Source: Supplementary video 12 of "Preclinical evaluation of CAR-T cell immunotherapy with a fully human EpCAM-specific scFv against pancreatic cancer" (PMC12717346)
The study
The authors put EpCAM-targeting receptors (CARs) into human T cells and test them on pancreatic cancer cell lines, spheroids, patient-derived organoids and mouse xenografts.

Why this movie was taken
It belongs to the spheroid co-culture assay. Human BxPC-3 pancreatic cancer cells (EpCAM positive) express GFP (green). In the mixed model they are combined 5:1 with EpCAM-negative hTERT-HPNE cells, whose red label is not shown in the GFP-only version. The effectors here are most likely control T cells without a CAR, added at 4 per target cell; they carry no stated fluorescent label. Single panel, GFP over bright field, Incucyte live imaging every 4 h for 3 days (printed clock 0 d to 3 d). Scale bar 600 µm.

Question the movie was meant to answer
What happens over three days to the green tumour cells and to the spheroid's size and shape when these T cells are present, and how are the added cells distributed around it?

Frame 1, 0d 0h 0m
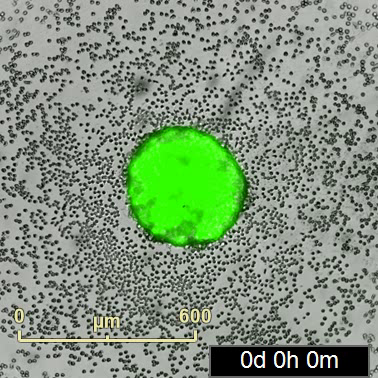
BxPC-3 pancreatic cancer cells have packed into a compact spheroid, a small avascular tumour model held together by epithelial adhesion. E-cadherin rises when BxPC-3 cells are grown as compact spheroids (PMC9028873); whether EpCAM itself adds adhesion is disputed. Each living tumour cell makes cytosolic GFP, so the signal reports cells that still express the protein and have intact membranes; a killed cell leaks it and goes dark. Around the spheroid lie human T cells, probably without a CAR. A CAR would let them recognise EpCAM, form a synapse and release perforin and granzymes. Without it, killing would need native receptors, for instance alloreactive TCRs, so this culture probably tests how much damage T cells do without EpCAM targeting.

At the start the tumour is intact: the spheroid is nearly round, about 400 µm across, with a continuous edge and GFP almost throughout. The signal is saturated in the middle, so modest early losses there could go unseen. Several dimmer patches lie in the outer part, the largest near one edge. They may be weakly expressing tumour cells, GFP-negative HPNE cells if this is the mixed model, or T cells lying over the tumour. The T cells are small, round and mostly single, denser near the spheroid and some already against its rim. That probably reflects settling in a curved well rather than homing, and no large activation clusters have formed.

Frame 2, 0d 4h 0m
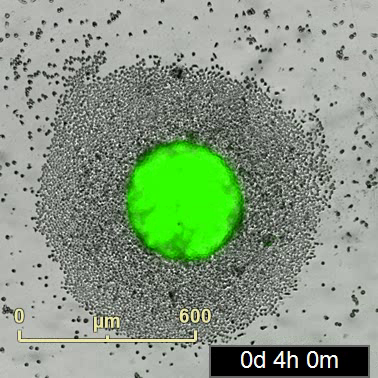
The T cells have gathered into a packed disc about 1 mm across, with the tumour at its centre and only scattered cells left outside. The disc holds far more T cells than were in view before, so many must have come from beyond the field or from the medium above. Its even, concentric shape supports the earlier idea of settling: on a curved, low-adhesion floor, T cells probably roll to the lowest point, where the spheroid also sits. Crawling toward tumour chemokines could cover this distance in four hours, but it should pile cells against the tumour, and no distinct collar is visible. Contact is now possible all around the rim, but crowding alone does not show recognition.

The tumour has not visibly responded: the spheroid remains about 400 µm across, with a smooth edge and strong GFP. The dim patches stay mostly in place, favouring GFP-negative or weakly expressing tissue over wandering T cells. One faint GFP spot within the disc may be a shed tumour cell or fragment.

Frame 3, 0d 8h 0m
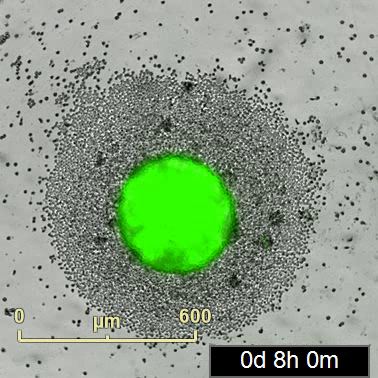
The T cells are beginning to stick to one another while the tumour stays intact. Several compact dark clumps, each a few cells wide, now stand out within the disc; some were faintly present at 4 h. T cells can cluster this way through LFA-1 binding ICAM-1 on neighbours, with or without activation, and dead cells or debris could look similar. The clumps lie scattered through the disc rather than gathering on the tumour, so they give no sign of EpCAM-directed engagement. The disc has also tightened by roughly 5%, probably through further settling and cell-cell adhesion.

The spheroid has slid about 50 µm through the crowd without comparable movement of the disc, so it is not firmly anchored; jostling by T cells or medium flow could have moved it. Its main dim patches travelled with it, strengthening the view that they belong to the tumour. Its diameter and strong GFP are essentially unchanged, so no substantial killing is visible at 8 h. The faint GFP spot persists in a clump beside it.

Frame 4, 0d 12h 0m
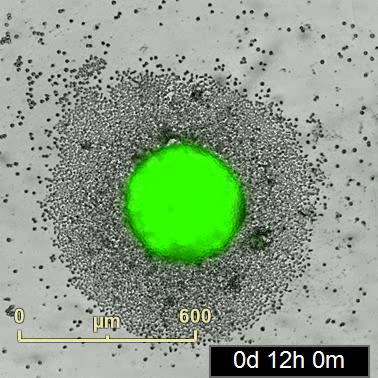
The T cells keep reorganising among themselves while the tumour holds. Some clumps from 8 h have shifted and others can no longer be picked out, as expected if motile T cells are held by reversible contacts. The clump carrying the faint GFP spot has grown denser, perhaps by taking in a neighbour, and lies nearer the tumour, because the clump itself has moved inward by roughly 25-35 µm and the spheroid has also shifted toward it. The spheroid has travelled about 45 µm, back almost to where it sat at 4 h, so it is rocking within the T-cell bed rather than drifting one way; medium flow or plate handling could do this. Another clump now abuts the rim beside a small cell-free gap, perhaps opened by contracting T cells or by the shifting spheroid. One contact like this does not establish recognition, and the disc as a whole has stopped tightening.

The spheroid remains about 400 µm across, smooth and strongly GFP-positive, so the tumour cells still adhere and no net killing is visible, though saturation could hide modest loss. Its largest dim patch now sits closer to the edge and smaller ones have faded. The spheroid may have rolled slightly, or GFP may have risen there; neither suggests spreading death.

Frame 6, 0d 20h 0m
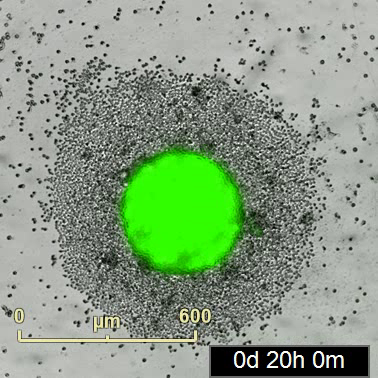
The tumour has begun to grow. The spheroid held its diameter through 12 h, then widens by about 4-5% in eight hours, from roughly 395-400 to 415 µm, with a rise at both 4 h steps. BxPC-3 division in the better-supplied outer layers is the likeliest driver, but this is fast for division alone, so slight flattening, brighter GFP at the edge or T cells on the rim may add to it. Its largest dim patch keeps nearly the same place and loses roughly a third of its area as bright tissue closes around it, so GFP gain or cell accumulation there is likely. A weaker patch toward another edge shows again about where one lay at 4-8 h, which leaves room for a small roll and return around 12 h. The outline stays smooth, with no visible shedding to suggest substantial killing.

The T cells still show reversible local clustering: one clump persists, others form or vanish, and the rim gap at 12 h has closed while another is now open elsewhere. The disc has not collapsed onto the tumour. The faint GFP-bearing clump lies nearer the rim and remains visible, so some GFP-containing material persists among the T cells.

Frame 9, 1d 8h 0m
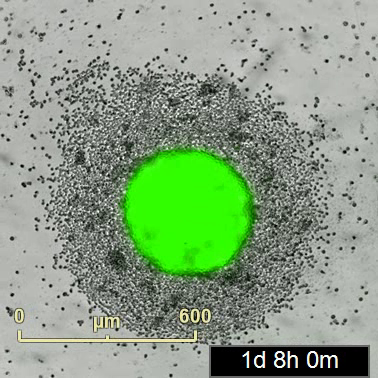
The tumour is growing despite dense T-cell contact. Its diameter has risen by a further 4-5%, from about 415 to 435 µm, in the same direction at each step. That is as much as in the eight hours before 20 h but spread over twelve, so growth is steady and already a little slower. Division in the outer layers is the likeliest cause, though flattening could contribute, since height is not seen. A few new small dim patches lie toward one side, but GFP stays saturated and the rim smooth, so any killing is being outpaced.

The faint GFP-bearing clump met the rim early in the interval and is no longer separate. It probably held viable tumour cells that re-adhered, perhaps through E-cadherin, although the spheroid may simply cover it.

The T-cell disc keeps its size: its margin looks a little grainier as some edge cells space out, but it has not moved outward measurably. Dark clumps are more numerous, and at least two have persisted and enlarged, so not all clustering is as transient as I described. They remain scattered, without a collar on the tumour.

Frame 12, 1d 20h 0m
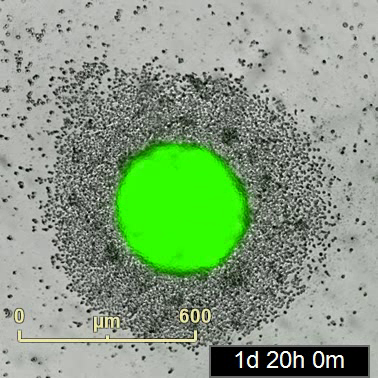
The tumour keeps growing, but more slowly. Its diameter rises by about 3%, from about 435 to 448 µm, compared with 5% in the previous twelve hours, and the roughly circular outline stays intact. Continued BxPC-3 division in the outer layers still fits best, perhaps with less nutrient or oxygen per cell as the spheroid enlarges. GFP is not lost from the rim inward, as effective killing should cause.

The dim patches that appeared by 1d 8h have nearly all faded, and the largest shrank progressively to a trace. They were therefore not expanding zones of death. GFP-positive cells may have filled in there, or T cells and debris lying over the tumour may have moved away. One weak new patch lies near the opposite edge, and saturation still hides modest GFP loss.

The T-cell disc loosens and spreads on one side, where its edge lies about 30 µm farther out, while its other sides hold. Local outward crawling could do this, or the enlarging tumour pushing cells aside. The clumps that I described as persistent are mostly weaker or dispersed, so even those contacts appear reversible. One compact clump remains near the rim, but T cells form no general collar, so sustained, tumour-directed engagement remains unsupported.

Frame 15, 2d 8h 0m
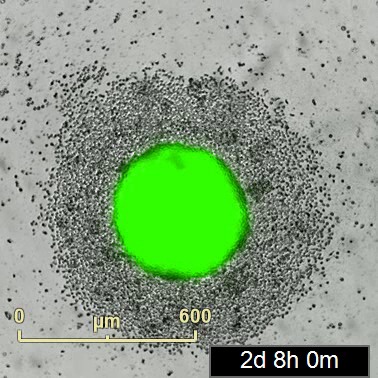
The tumour is still growing, but more slowly. Its diameter rises only about 2%, from 448 to roughly 456 µm, in small steps that all go the same way. Proliferation in the outer layers may be slowing further as the spheroid gets larger and nutrients become scarcer, though growth in height would be missed. The smooth rim and saturated GFP still argue against extensive killing.

One small dim patch near the edge has deepened and enlarged steadily, from a barely visible spot to about 30 by 60 µm. It could be a pocket of dying tumour cells, or T cells or debris lying over them. It is the only patch that grows, and another weak patch near the opposite rim faded, so tumour-wide GFP loss is not under way.

The T-cell disc has nearly stopped loosening, and its sparse outer fringe has thinned on one side, so the outward spread I inferred has not clearly continued. A clump has formed beside the tumour while another has dispersed, again reversible local contact without a collar. Many outlying T cells look smaller, from shrinkage or a focus shift.

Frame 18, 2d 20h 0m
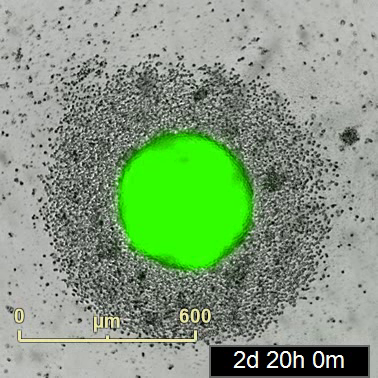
The tumour is holding its mass and still creeping outward: its diameter goes from about 456 to 462 µm, roughly 1%, small but in the same direction at each step, so the slowing seen at 2d 8h continues. The small dim patch persisted for most of the interval and then shrank to a faint trace. That argues against a growing pocket of death; T cells or debris lying over the tumour, or tumour cells filling in, fit better. Two stretches of rim have meanwhile dimmed. One, near the old patch, has spread to roughly 20 by 60 µm; the other, fainter, faces the T-cell clump beside the tumour. Each could be local damage, T cells over the edge or a tilt of the spheroid. One side also looks flatter, but nothing is shed, so effective killing remains unsupported.

A compact clump about 65 µm across, probably T cells, entered from outside the field and travelled roughly 130 µm toward the disc in four hours. Moving as one body, it probably rolled down the curved floor rather than homing to tumour signals. Within the disc, the clump beside the tumour separated slightly from the rim while others condensed farther out. T cells thus keep binding one another without forming a collar on the tumour.

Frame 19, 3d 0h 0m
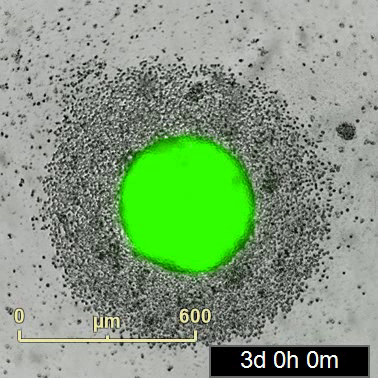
The tumour ends the three days intact, with no further growth that a single 4 h step could show: its diameter is about 463 µm, with a continuous rim and saturated GFP. From about 395-400 µm at the start, that is roughly 17% wider, or about 60% more volume if it stayed spherical. BxPC-3 division has therefore probably outpaced any loss to T cells packed against it. The earlier small dim spot has nearly gone, while the faint one facing a T-cell clump persists and now sits slightly inside the rim. This could be local damage or overlying cells; it has not spread. The slightly dimmer rim persists without shedding.

The compact clump outside the disc has rounded up with a smoother edge, probably as its cells tighten their adhesions. It moved only about 20 µm, mostly sideways, which weakens my rolling explanation and gives no support to homing; medium flow may have carried it earlier. T cells still form no collar, as expected without EpCAM targeting, though the movie alone cannot prove the CAR is absent.

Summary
BxPC-3 tumour cells adhere into a spheroid and report their survival through retained GFP. T cells kill on contact only if a receptor recognises the tumour. At 0 h the spheroid is about 395-400 µm wide, with T cells mostly single around it. By 4 h these form a packed disc about 1 mm wide, probably by settling to the low point of a curved well, so contact is possible all round the rim. The tumour nonetheless stays smooth and strongly GFP-positive. It holds its width to 12 h, then widens to about 415 µm by 20 h, 435 µm at 1d 8h, 456 µm at 2d 8h and 463 µm at 3 d, ever more slowly. That is about 60% more volume if it stayed spherical, most likely from division in the outer layers outpacing any loss. The T cells clump with one another, mostly reversibly. Their disc tightens by about 5% by 8 h, holds to about 1d 8h and then spreads slightly, first on one side, but it neither collapses onto the tumour nor forms a collar. Dim patches come and go without spreading through the tumour.

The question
With these T cells present, the tumour cells keep their GFP, and the spheroid grows about 17% wider while staying nearly round and continuous. The added cells form a broad disc around it from 4 h to the end, with scattered cells outside. The 0 h, 8 h, 1d 8h and 3d frames show this best. Retained GFP is the stronger evidence. In five other movies of the study, presumably wells with CAR-T cells, GFP dims from the rim and is mostly or almost entirely lost by 3 d, while a dark, irregular halo grows around the tumour and the whole object can become wider than here. Width alone therefore does not show survival. A broad T-cell bed also forms early in those wells, so the disc is not a sign of recognition or its absence. The movie answers clearly for size, shape and T-cell distribution, but only partly for tumour-cell health, because saturated GFP and a flat projection hide modest killing, deep death and height changes. The contrast fits T cells without a CAR but does not prove that identity, and without a tumour-only spheroid it cannot show whether these T cells slowed growth. The starting width matches the movies that show the HPNE label (about 395-410 µm) better than two GFP-only movies with smaller spheroids (about 345 µm), so the mixed model is somewhat likelier.

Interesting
First, spheroid growth slows steadily, from about 2.6 µm of diameter per hour between 12 and 20 h to about 1 between 1d 8h and 1d 20h and 0.5 after 2d 8h. Nutrient or oxygen limits, medium consumption by the T cells, cytokines such as IFN-γ, or low-level killing could cause this. I am fairly sure of the slowing, not of its cause. Tumour-only spheroids, medium replacement, and Ki-67 and cleaved caspase-3 staining of sections would help separate these.

Second, the largest dim patch, present at 0 h, shrinks from about 16 h and has gone by 2d 8h. Weakly expressing tumour cells may have brightened, tumour cells may have overgrown GFP-negative HPNE cells, or the two may have sorted by differential adhesion; rotation could look similar. In a sister mixed spheroid, dim GFP patches do not clearly coincide with the HPNE label, so confidence in an HPNE origin is low. Unsaturated confocal stacks with that label would tell.

Third, T-cell clumps mostly dissolve, yet a compact one about 65 µm across appears outside the disc late and rounds up. This could be local activation, LFA-1–ICAM-1 adhesion (which clusters activated T cells, PMC6143661) or dying cells. I am fairly sure of the reversibility, unsure of the clump's identity. CD25 or CD69 staining, a viability dye and LFA-1 blockade would test it.

